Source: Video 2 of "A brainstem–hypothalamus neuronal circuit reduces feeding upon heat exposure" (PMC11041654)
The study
The authors ask whether tanycytes, specialised cells lining the third ventricle of the mouse brain, receive input from neurons, and what part they play in the response to heat.

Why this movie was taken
It is the recording made before the AMPA-receptor blocker NBQX is added; a separate movie shows the slice with the drug. It is an acute coronal hypothalamic slice (250–300 µm) in plain artificial cerebrospinal fluid, from an adult male Rax-CreERT2::PC-G5-tdT mouse given tamoxifen, so that tanycytes carry the calcium sensor GCaMP5g (brighter when calcium rises). A neuron near the ventricle wall is patch-clamped and made to fire by injecting current. Single panel, camera imaging through a 40x water-immersion lens; false colour appears to code intensity, black/blue low to red high. The related figure gives 300 ms between frames, and the caption says 50 fps, probably playback speed. There is no printed clock, scale bar or stimulus mark; when the neuron is stimulated and which spot it is are not marked.

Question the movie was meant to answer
Does the calcium signal in tanycytes change when a nearby neuron is made to fire, and if so, where and when?

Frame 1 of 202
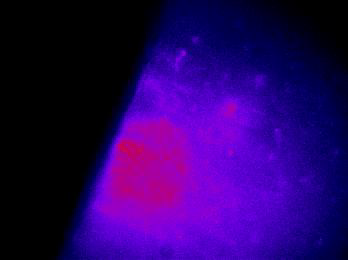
Tanycytes line the wall of the third ventricle, with cell bodies facing the cerebrospinal fluid and, in general, one long basal process running into the hypothalamus among neurons and blood vessels. That places them between fluid, blood and neural circuits. They are not known for firing trains of action potentials, so calcium is a natural readout of their activity, arriving through membrane channels or from internal stores. Here one neuron near the wall will be driven to spike. If it, or cells it recruits, releases glutamate onto tanycytes, AMPA receptors could depolarise them and raise calcium, which is why the companion recording uses NBQX.

This frame gives the tissue's starting level, which need not be rest. The dark, sharply bounded space is most likely the ventricle, and the strongest GCaMP5g signal sits against its wall, as expected for a group of tanycyte bodies, blurred by light from deeper in the slice. Fainter spots farther into the tissue, one of them clearly brighter than its surroundings, may be tanycyte processes or other labelled cells; the patched neuron cannot be identified. One frame cannot separate raised calcium from dense sensor expression or overlapping cells. A later rise or fall in any of these structures would show that it is active.

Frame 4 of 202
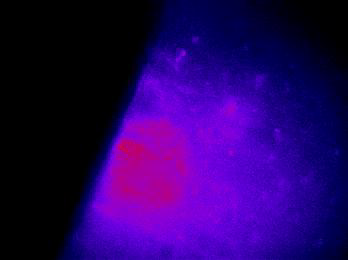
One labelled structure deeper in the tissue is losing calcium, while the tanycytes at the wall show no calcium response. Over these three intervals, about 0.9 s at 300 ms per frame, the deep structure's GCaMP5g signal drops by about 9%, and its brightness above the surrounding tissue by about a fifth. The wall group fades by only about 2%, as does the tissue around the deep structure, by 2 to 3%. A slow fade shared by the whole field is best read as bleaching when the light comes on; the extra fall in one structure is not.

That structure was therefore probably above rest when recording began, with pumps now returning calcium to stores or out of the cell. Either it was active just before the first frame, spontaneously or after earlier drive, or it holds a fluctuating calcium level. The wall group's silence says little about the synapse, because the neuron may not have been driven yet, and a brief, small AMPA-receptor current might be missed by this sensor.

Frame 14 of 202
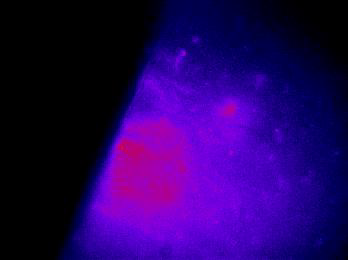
The labelled structure deeper in the tissue reverses course: its calcium stops falling and rises again. Its GCaMP5g signal reaches a low point near frame 6, then climbs steadily to the present, about 2.4 s at 300 ms per frame, which brings it back to where it stood at frame 1, with the bright area widening slightly toward the ventricle. The tanycyte group at the wall fades a further 2% with the rest of the field, so lamp flicker or a focus shift across the slice is unlikely to explain a rise in one place.

A climb over seconds is slower than the sensor's own response, so calcium is probably accumulating, either through repeated entry during a train of inputs or by release from internal stores. A fall followed by a regain also suits a cell whose calcium was already fluctuating. The structure could be part of a tanycyte process or a labelled cell body in the parenchyma; blur prevents a choice. With no stimulus mark, an evoked response and a spontaneous transient both remain possible. Any response so far is local, with no visible spread to the tanycyte bodies at the wall.

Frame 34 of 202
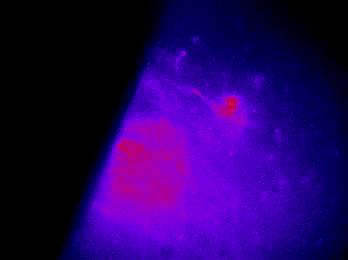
The labelled cell deeper in the tissue now undergoes a second, larger calcium rise, and calcium travels from its body out along a process toward the ventricle. After the first climb its GCaMP5g signal levels off and dips slightly until frame 28, then climbs steeply from frame 29 to 34, about 1.5 s. The base of the process lights with the body around frames 31 and 32, and a brighter stretch closer to the ventricle follows at 33 and 34, roughly 0.5 s later. The side of the cell facing away from the ventricle brightens too, so calcium also enters a second, blurred extension there.

The shape argues for one cell with a body set back from the wall and a process toward it. The process did not grow; calcium made it visible. The ordered delay is easier to explain by calcium spreading along the process, through diffusion or store release, than by the whole membrane depolarising at once, although slower entry in the outer part could look similar. A tanycyte with its body set back from the wall would fit; a labelled neuron or glial cell in the parenchyma is not excluded, since this Cre line can mark a few parenchymal cells when induced before birth (PMC3974648). The wall group does not rise, so the response, evoked or spontaneous, is still confined to this cell.

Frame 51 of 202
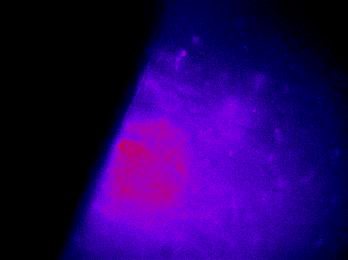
The responding cell reaches its calcium peak near frame 38 and then clears most of the load. Calcium first completes its run along the process: the part nearer the ventricle reaches half of its own rise at about frame 35, roughly 1 s after the body, and the visible signal stops short of the wall. The body then declines from about frame 40, falls steadily from 41 to 48, and has lost about half of the eventual drop by frame 45. By 51 it is below the lowest level seen in the opening frames, which supports the idea that the cell was above rest when recording began.

The rounded peak suggests that entry or store release wound down over a second or so from about frame 40, leaving pumps in charge; no abrupt shut-off is seen. The process fades slightly ahead of the body, by about 0.4 s at half height, and is lost by 48. A thin process has more membrane for its volume, so faster clearance there is expected. Full recovery argues against damage.

The tanycyte group at the wall shows no rise while the cell peaks, so this transient did not visibly recruit it. Whether the neuron evoked it remains open; a repeat would help.

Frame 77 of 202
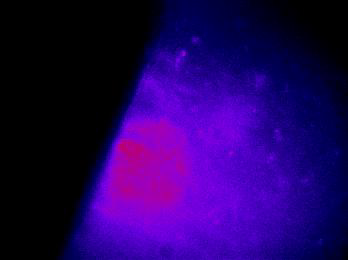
The responding cell finishes clearing its calcium and then stays quiet. Its body still stood above the surrounding haze at frame 51; it fades gradually, with a time constant of about 3 s, through frames 55 to 64 and by 77 has merged with the diffuse background, about 8 s after 51 at 300 ms per frame. Recovery therefore has a slow tail after the main drop.

A tail of seconds is probably too long for GCaMP5g unbinding alone. It suggests that pumps were removing the last of the calcium load, perhaps while mitochondria or other buffers gave some back.

No second transient follows, in the body or its process. That could mean the neuron was not driven again, the cell's stores were refilling, or a spontaneous event simply did not recur. The tanycyte group at the wall and the small labelled spots show no clear rise, so there is also no sign of a delayed spread to their neighbours.

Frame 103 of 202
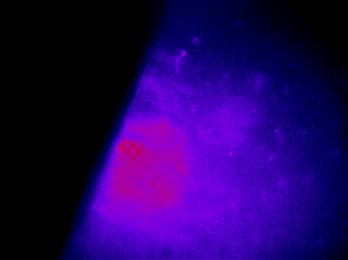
A small labelled spot deep in the tissue, farther from the ventricle than the cell that responded earlier, gives a brief calcium rise of its own. Its GCaMP5g signal starts up at frame 96, peaks at 98 about a third above its level just before, and is back near that level by 103, some 2 s in all at 300 ms per frame. A rise over a few frames with a slower fall is the shape of a calcium transient; noise would not follow it. The spot is much smaller than the responding cell's body, so it may be a swelling or bouton on a fine process; tanycyte processes carry both, some touching neurons and vessels (PMC7818493). Other labelled cells could give the same spot.

The earlier responder stays lost in the haze, now some 20 s after its peak, and the tanycyte group at the ventricular wall does not rise. The wall's quiet makes a slow, delayed wave from that cell less likely. The spot's event comes long after the responder recovered, with no visible activity linking the two, so local spontaneous release from stores and a separate input are both possible.

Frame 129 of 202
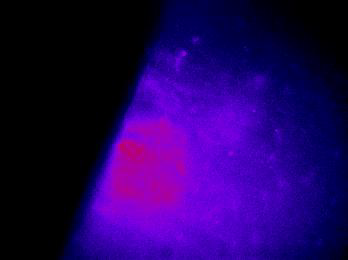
The small labelled spot deep in the tissue fires again. Its GCaMP5g signal rises from about frame 110, peaks at 112 to 113 roughly a fifth above its level before, holds a shoulder to about 117 and is back by 120, some 3 s at 300 ms per frame. This is the same place as the rise that peaked at frame 98, about 4 s earlier, so one structure is producing repeated local calcium pulses. The shoulder suggests that two releases or entries overlapped before pumps cleared the first.

The pulse stays in that spot and recruits no visible neighbour. The tanycytes at the ventricular wall do not rise, and the earlier responder's body and process stay lost in the haze, now nearly 28 s after its peak, so its transient still stands as a single episode.

Repetition within seconds, while the large cell stays silent, suggests that the two are independently driven. The spot may be spontaneously active, or may receive input the large cell does not; with no stimulus mark the movie cannot tell. For the responding cell, a rare spontaneous event or a neuron driven only once would both still fit.

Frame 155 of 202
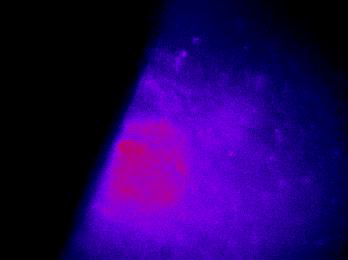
The tanycytes at the ventricular wall and the cell that responded earlier stay at resting calcium for another 8 s or so. GCaMP5g in the wall group keeps its level and extent, the small spots deeper in the tissue vary only within flicker, and the responding cell is still lost in the haze about 35 s after its peak.

The steady wall signal also suggests that bleaching or drift out of focus is not what hides a response there. Small events are harder to rule out: GCaMP5g is dim at resting calcium, so a weak AMPA-receptor depolarisation that admits little calcium could pass unseen, especially beneath the out-of-focus light. What can be said is that no large, store-release-sized transient occurs. The long silence after one strong episode would fit a single bout of neuronal drive, but a rare spontaneous event fits equally well without the stimulus timing.

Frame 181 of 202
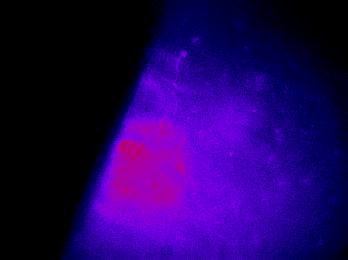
The small labelled spot deep in the tissue produces a third calcium pulse, about 17 s after its second. Its GCaMP5g signal takes a small step near frames 162 to 163, then rises to a peak at 168, about a third above its resting level, and is gone by 175, some 4 s in all at 300 ms per frame. The position matches the two earlier pulses, so this is one structure active intermittently. The small step followed by a larger rise suggests local release or entry that built up before it took off, then pumps clearing it. No neighbour is recruited.

The irregular gaps, about 4 s and then 17 s, look more like spontaneous local activity or irregular input than a fixed oscillator, although three events are few and a stimulus pattern cannot be ruled out. A process swelling, a bouton or an endfoot would suit its size.

The tanycytes at the ventricular wall do not rise over these 8 s or so, and the cell that responded earlier stays silent, now about 43 s after its peak.

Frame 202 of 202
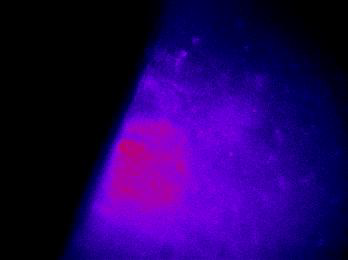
The tanycytes at the ventricular wall end the recording without a calcium rise, and the cell that responded earlier stays silent about 50 s after its peak, at 300 ms per frame. The deep spot that pulsed three times is quiet for these last 6 s, and the other small spots only flicker.

Over the whole minute, then, two structures showed clear calcium activity. One labelled cell set back from the wall began above its later resting level, dipped, rose in two steps with calcium spreading along its process toward the ventricle, and then cleared it without a repeat. A small spot deeper in the tissue gave three local pulses later. Neither visibly spread to the wall group, whose only change was a slow fade of about 8%, mostly early and shared with the tissue, as bleaching would give.

The cell's response is what a localised input, followed by recovery, could produce, but without spike timing a spontaneous event remains possible, and the spot's pulses show that this slice has local calcium activity while the large cell is silent. Loss of the cell's response in NBQX, with the neuron still firing, would point to AMPA receptors, though not to whether they act on this cell directly or through recruited neurons.

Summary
Tanycytes lie between ventricular fluid and hypothalamic circuits, and calcium entry or store release can report input to them. At about 300 ms per frame, one labelled cell set back from the wall gave the only large response. It already stood above its later resting level at frame 1, lost calcium until about frame 6, regained it by frames 14–15 (about 4 s), then dipped slightly. From frame 29 (8 s) calcium climbed steeply in the body and ran along a process toward the ventricle, the outer part lagging the body by about 1 s. The body peaked near frame 38 (11 s), was about half cleared by frame 45 (13 s), and merged with the haze by frame 77 (23 s), the last part with a time constant near 3 s, probably as pumps cleared the load. It then stayed quiet to about 60 s. A small spot deeper in the tissue later gave three local pulses of 2–4 s, peaking near frames 98, 113 and 168 (29, 34 and 50 s). The tanycyte group at the wall showed no rise, only a slow fade of about 8% shared with the tissue, most likely bleaching.

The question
Partly. One labelled cell near the ventricle shows a clear calcium rise in frames 6–15 and again in 29–45, in its body and its process toward the wall. The wall group does not follow. That silence means something, because in the paper's Supplementary Video 1, from a different view, wall tanycytes do give a brief, obvious rise. In the NBQX movie, which appears to show the same field, neither the cell nor the deep spot gives any comparable transient. That is consistent with a need for AMPA receptors, but the cell fired only once here, and one silent minute could be chance. Neither movie marks the neuron's spikes or its location, so neither shows that the neuron caused the rise. The cell's raised calcium at frame 1, and the deep spot's repeated pulses, keep earlier drive or spontaneous activity plausible; small brief rises also occur in an unstimulated slice (Supplementary Video 7). The cell's position and process suit a tanycyte, but another labelled parenchymal cell is not excluded. Aligned spike timing and repeats are needed.

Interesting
Calcium moves outward from the cell body toward the ventricle in order, over about 1–1.5 s, and stops being visible short of the wall. I am fairly sure of the order. Store release or diffusion would explain it better than a membrane depolarising all at once, but slower entry in the outer process could mimic it. The process is also unevenly lit, strongest in one stretch, which may be a release site or only the part in focus. Faster two-photon line scans, with stores emptied, would test both.

The deep spot pulses three times at one place while everything else is quiet. I am confident that these are real transients and unsure what the structure is. Tanycyte processes carry swellings and boutons that touch neurons and vessels (PMC7818493), so it may be a local signalling compartment. Filling the cell with dye, and repeating in tetrodotoxin, would tell whether it belongs to a tanycyte and needs neuronal firing.

One cell responds while the wall group appears silent, although tanycytes are coupled through connexin 43 (PMC6275304). Input may be selective, or coupling too weak to spread a calcium rise, though GCaMP5g could miss small events. My confidence is moderate for large transients only. Paired recordings from a spiking neuron and several tanycytes, with and without gap-junction blockers, would test this.

